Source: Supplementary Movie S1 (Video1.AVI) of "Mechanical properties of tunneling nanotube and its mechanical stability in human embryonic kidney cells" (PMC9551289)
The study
The authors examine the mechanics of tunneling nanotubes (TNTs), thin membrane tubes that connect separate cells and hover above the substrate, in cultured human embryonic kidney (HEK293) cells. They use atomic force microscopy, microfluidic flow and live fluorescence imaging.

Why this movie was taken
It belongs to the part on the membrane tension of TNTs. The HEK293 cells stably express Cavin-1 tagged with EGFP (green), a marker protein of caveolae, small membrane invaginations that are known to disassemble when membrane tension rises. The signal on the TNT was compared with that in the connected cells. No drug or flow treatment is stated for this movie. It is a single-panel live confocal view of two cells joined by a TNT, 40x objective, 5 min per frame for 25 min (6 frames); the printed clock reads hours:minutes. No scale bar is visible in the frames seen.

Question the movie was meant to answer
How is Cavin-1-EGFP distributed on the TNT and the cells it connects, and does its signal on the TNT, or the TNT's length, change over time?

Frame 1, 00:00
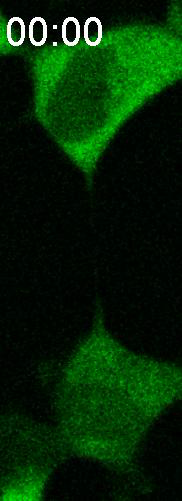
Two HEK293 cells are joined by a tunneling nanotube, a membrane tube held above the substrate, usually with an actin core. Both cells make Cavin-1-EGFP, the coat protein that works with caveolin to shape caveolae. In other cells, caveolae flatten when membrane tension rises, giving up stored membrane and releasing cavin into the cytosol. Cavin on the tube, compared with the cell bodies, may therefore report how taut the tube membrane is, and the movie asks whether that signal or the tube's length changes over 25 minutes.

At the start the tube already spans the gap and looks straight, as expected of a membrane under tension. Each cell body tapers into it through a cone, which suggests that the tube pulls on the cell edge. Cavin-1 fills the cytoplasm of both cells, is sparser over the upper cell's nucleus, and is stronger in the upper cell, probably because of higher expression. No distinct caveolar spots or membrane rim are resolved, so much of the signal may be cytosolic. Cavin-1 fades along each cone and is barely above background mid-tube. Few caveolae there would fit high tension, but so thin a tube also holds little protein and may lie partly out of focus.

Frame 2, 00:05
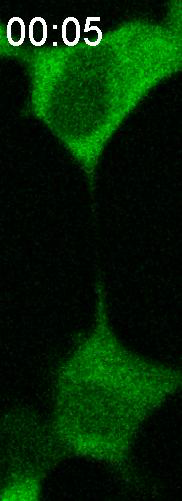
The lower cell now carries Cavin-1 further into its end of the tube. Its cone has drawn out into a longer, brighter taper that gains roughly a sixth of the gap between the cones. Cavin-1 also reaches a little further from the upper cone, while mid-tube stays close to background. The distance between the cone tips has not clearly changed, so the nanotube has kept its length, and it is still nearly straight.

Probably some cytoplasm and membrane from the lower cell have entered the tube base and thickened it, bringing Cavin-1 along. The lower cytoplasm itself is also slightly brighter. Because the signal in the taper is smooth and without spots, it need not mean new caveolae or lower tension. A small focus shift that brings more of the suspended tube into the optical section could look similar, and file compression can erase the faintest signal.

Both cell edges are active beside the roots. The upper cell's concave free margin has pulled back next to its cone, which could reflect ordinary cortical contraction between adhesions. The lower cell has put out a small bump on its shoulder just beside the tube, probably a short protrusion. The tube's attachments have held in place.

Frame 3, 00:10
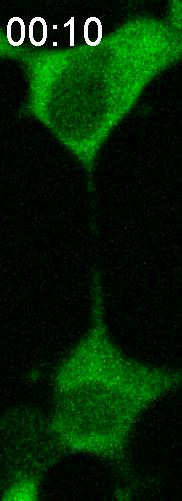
Cavin-1 now extends further along the nanotube from both cells, while the upper cell begins to give ground. The bright part of the lower taper reaches nearer to mid-tube without getting brighter at its base, and a faint, patchy stretch of Cavin-1 can be followed from the upper cone almost to the middle. Cytoplasm moving into the tube from both roots would do this, as would better focus on the tube. The patches are only slightly above background and file compression exaggerates them, so they are not evidence of caveolar clusters.

The upper cell keeps retracting its free margin beside the cone, flattening its shoulder, and its cone tip withdraws while the lower tip stays in place. The distance between the tips grows by about 4%. Actomyosin contraction is a likely cause. The tube has either stretched a little or taken over a length that was cone.

A short mid-tube stretch shows no Cavin-1 above background, but a severed tube would be expected to recoil or go slack, so the tube is probably intact and too thin or poorly focused there. Its lower root has shifted sideways. The lower end now stands more upright across the gap while the upper part keeps its slant, so the tube may be very slightly bowed. The lower nucleus stands out a little more clearly, perhaps from a focus shift, so small intensity changes on the tube are weak evidence about tension.

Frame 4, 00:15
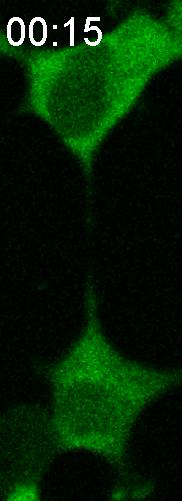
The nanotube re-aligns between two moving anchor points. The lower root shifts in the same direction as before, the upper cone tip follows by less, and the tube, which leaned by about three degrees, now crosses almost perpendicular to the gap. Small adjustments of the cell cortex and adhesions probably carry the roots, and a taut tube takes the shortest path between them. Stage drift alone is unlikely, because the two roots and a neighbouring cell do not move together.

The lower cell keeps reshaping: its margin opposite the tube has drawn in slightly, and its tube-side cone has more concave flanks. The upper cone narrows more gradually into the tube. Its tip still withdraws, but more slowly than in the previous interval, so the tube between the cones is only about 2% longer than five minutes ago.

Faint Cavin-1 can still be followed from the upper cone to about mid-tube, more evenly than before, and from the lower root along its taper, leaving only a short empty stretch between. The total on the tube has not clearly risen or fallen, while both cells look slightly dimmer. Its distribution therefore seems steady over this interval, giving no evidence that caveolae are assembling or disassembling on the tube.

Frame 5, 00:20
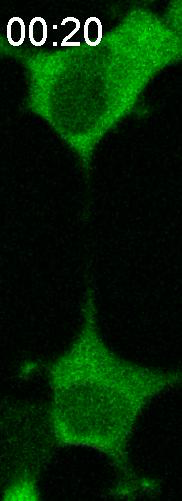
The upper cell draws its cone further back while the lower root stays in place, so the distance between the cones grows by about another 3%. The nanotube follows with its ends in line and probably stays taut. Cortical contraction, or movement of the upper cell's contents toward its far side, where its margin advances, could pull the cone back.

Cavin-1 now fades sooner along the lower taper, and its faint stretch from the upper cone also ends earlier, leaving a longer near-empty middle. Cytoplasm draining back from the tube could explain this, as could less of the tube lying in the optical section. Both cell bodies look slightly brighter at this moment, so general bleaching or a dimmer exposure is not the cause.

A focus change is plausible, because the lower nucleus is better outlined, with a Cavin-1-rich strip of cytoplasm beneath it. Small Cavin-1-positive patches that were already faintly present beside both cells also become more distinct. They may be low-lying edge protrusions, probably ruffles or thin processes, that came into focus or extended. If the section moved toward the substrate, the suspended tube would dim without losing cavin.

The upper cone retracts gradually and the lower cone hardly at all, so the dimming, for which focus is a simple explanation, cannot be read as caveolar disassembly.

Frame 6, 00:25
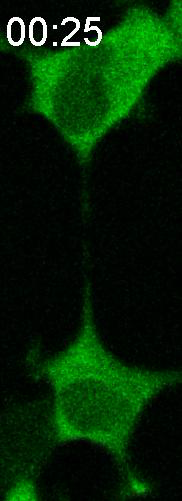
The nanotube probably still spans the gap after 25 minutes and remains straight. Faint Cavin-1 can now be followed along most of its path, including much of the previously dark middle; only a short stretch nearer the upper cell is at background. The lower taper reaches further again. Because the dimming at 00:20 reversed within one interval, a temporary loss of the tube from the optical section remains more likely than cavin loss, although cytoplasm moving in and out of the tube is possible.

The lower cell keeps reshaping: its far margin makes its largest step toward the tube, its nucleus shifts slightly the same way, and its cytoplasm brightens. The patch beside its shoulder draws out into a strand that meets the outward-spreading edge, and the scattered patches near its far corner give way to one brighter tip on a thin process. Local protrusion and cortical contraction probably drive this, while the upper cone tip withdraws only slightly.

Over the whole movie the distance between the cones has grown by about 10%, almost entirely because the upper cone drew back. Cavin-1 in the middle of the tube has risen from about 1% to about 10% of the average cell-body level, mostly within the first ten minutes. A lengthening tube that does not lose Cavin-1 gives no sign of caveolae disassembling on it. Its low level still fits few caveolae on a tense, thin membrane, but cannot prove it.

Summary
A tunneling nanotube is a thin membrane tube held above the substrate between two cells. Here it appears to stay attached to both HEK293 cells for 25 minutes. It enters each cell through a tapered cone and stays nearly straight, as expected under tension. Cavin-1 fills both cytoplasms, more strongly in the upper cell, and fades along the cones to background mid-tube (00:00). At 00:05 Cavin-1 reaches further into the lower tube base, and at 00:10 it extends toward the middle from both cells, through inflow of cytoplasm or a better-placed optical section. Meanwhile the upper cone draws back, fastest up to 00:10 and continuing more slowly afterwards, and the tube's roots shift sideways by unequal amounts until the tube stands almost perpendicular to the gap (00:15). At 00:20 the tube dims, then recovers at 00:25, when faint Cavin-1 can be followed along most of it. The lower cell draws its far margin toward the tube, shrinks in outline and brightens. Cortical contraction and changing adhesions probably drive this reshaping.

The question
The movie answers partly. In every frame Cavin-1 is much weaker on the tube than in either cell, grading down from both roots. It does change: the middle of the tube rises from about 1% of the average cell-body level at 00:00 to about 9-10% at 00:10 and 00:15, dips at 00:20, and reaches about 10% at 00:25. The rise is uneven, and focus and file compression make the faintest values uncertain. The distance between the cone tips grows by about 10%, because the upper cone withdraws while the lower one stays put. Whether membrane was added, the tube stretched, or cone became tube cannot be told, and no scale bar is visible. In other cells, raised tension releases cavin from caveolae into the cytosol (PMC3903133), so low cavin fits few caveolae on a tense membrane. Small tube volume, focus and unresolved caveolae also explain it. Much of the tube signal may be cytosolic cavin, so tension itself is not shown.

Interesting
First, the dimmer lower cell carries Cavin-1 further into the tube than the brighter upper cell, most clearly at 00:05 and 00:10; by 00:25 the two sides are more alike. Its base may be wider, or cytoplasm may enter more easily from that side. Confidence is moderate, because a tilted tube would look similar. Z-stacks with a membrane dye and a free cytosolic fluorophore would separate these.

Second, the cells' Cavin-1 levels become less unequal: the brighter parts of the upper cytoplasm go from about 1.6 to 1.2 times those of the lower. This is mainly because the lower cell brightens by about a third as its outline shrinks by about a sixth. Its summed signal rises only about 7%, so crowding of the same protein into a smaller area, or focus, explains most of it, and transfer through the tube is not shown. Confidence that the gap narrows is moderate; the cause is uncertain. Photoactivating a tagged cavin in one cell and tracking it in the other would test exchange.

Third, the tube lengthens and its roots move sideways without visibly detaching. The anchor may slide along the cortex or travel with the reshaping cell edge. The movement is clear and unequal at the two ends, so stage drift cannot explain all of it; its mechanism is a guess. Imaging actin and adhesion markers with substrate beads, with and without myosin inhibition, would help.

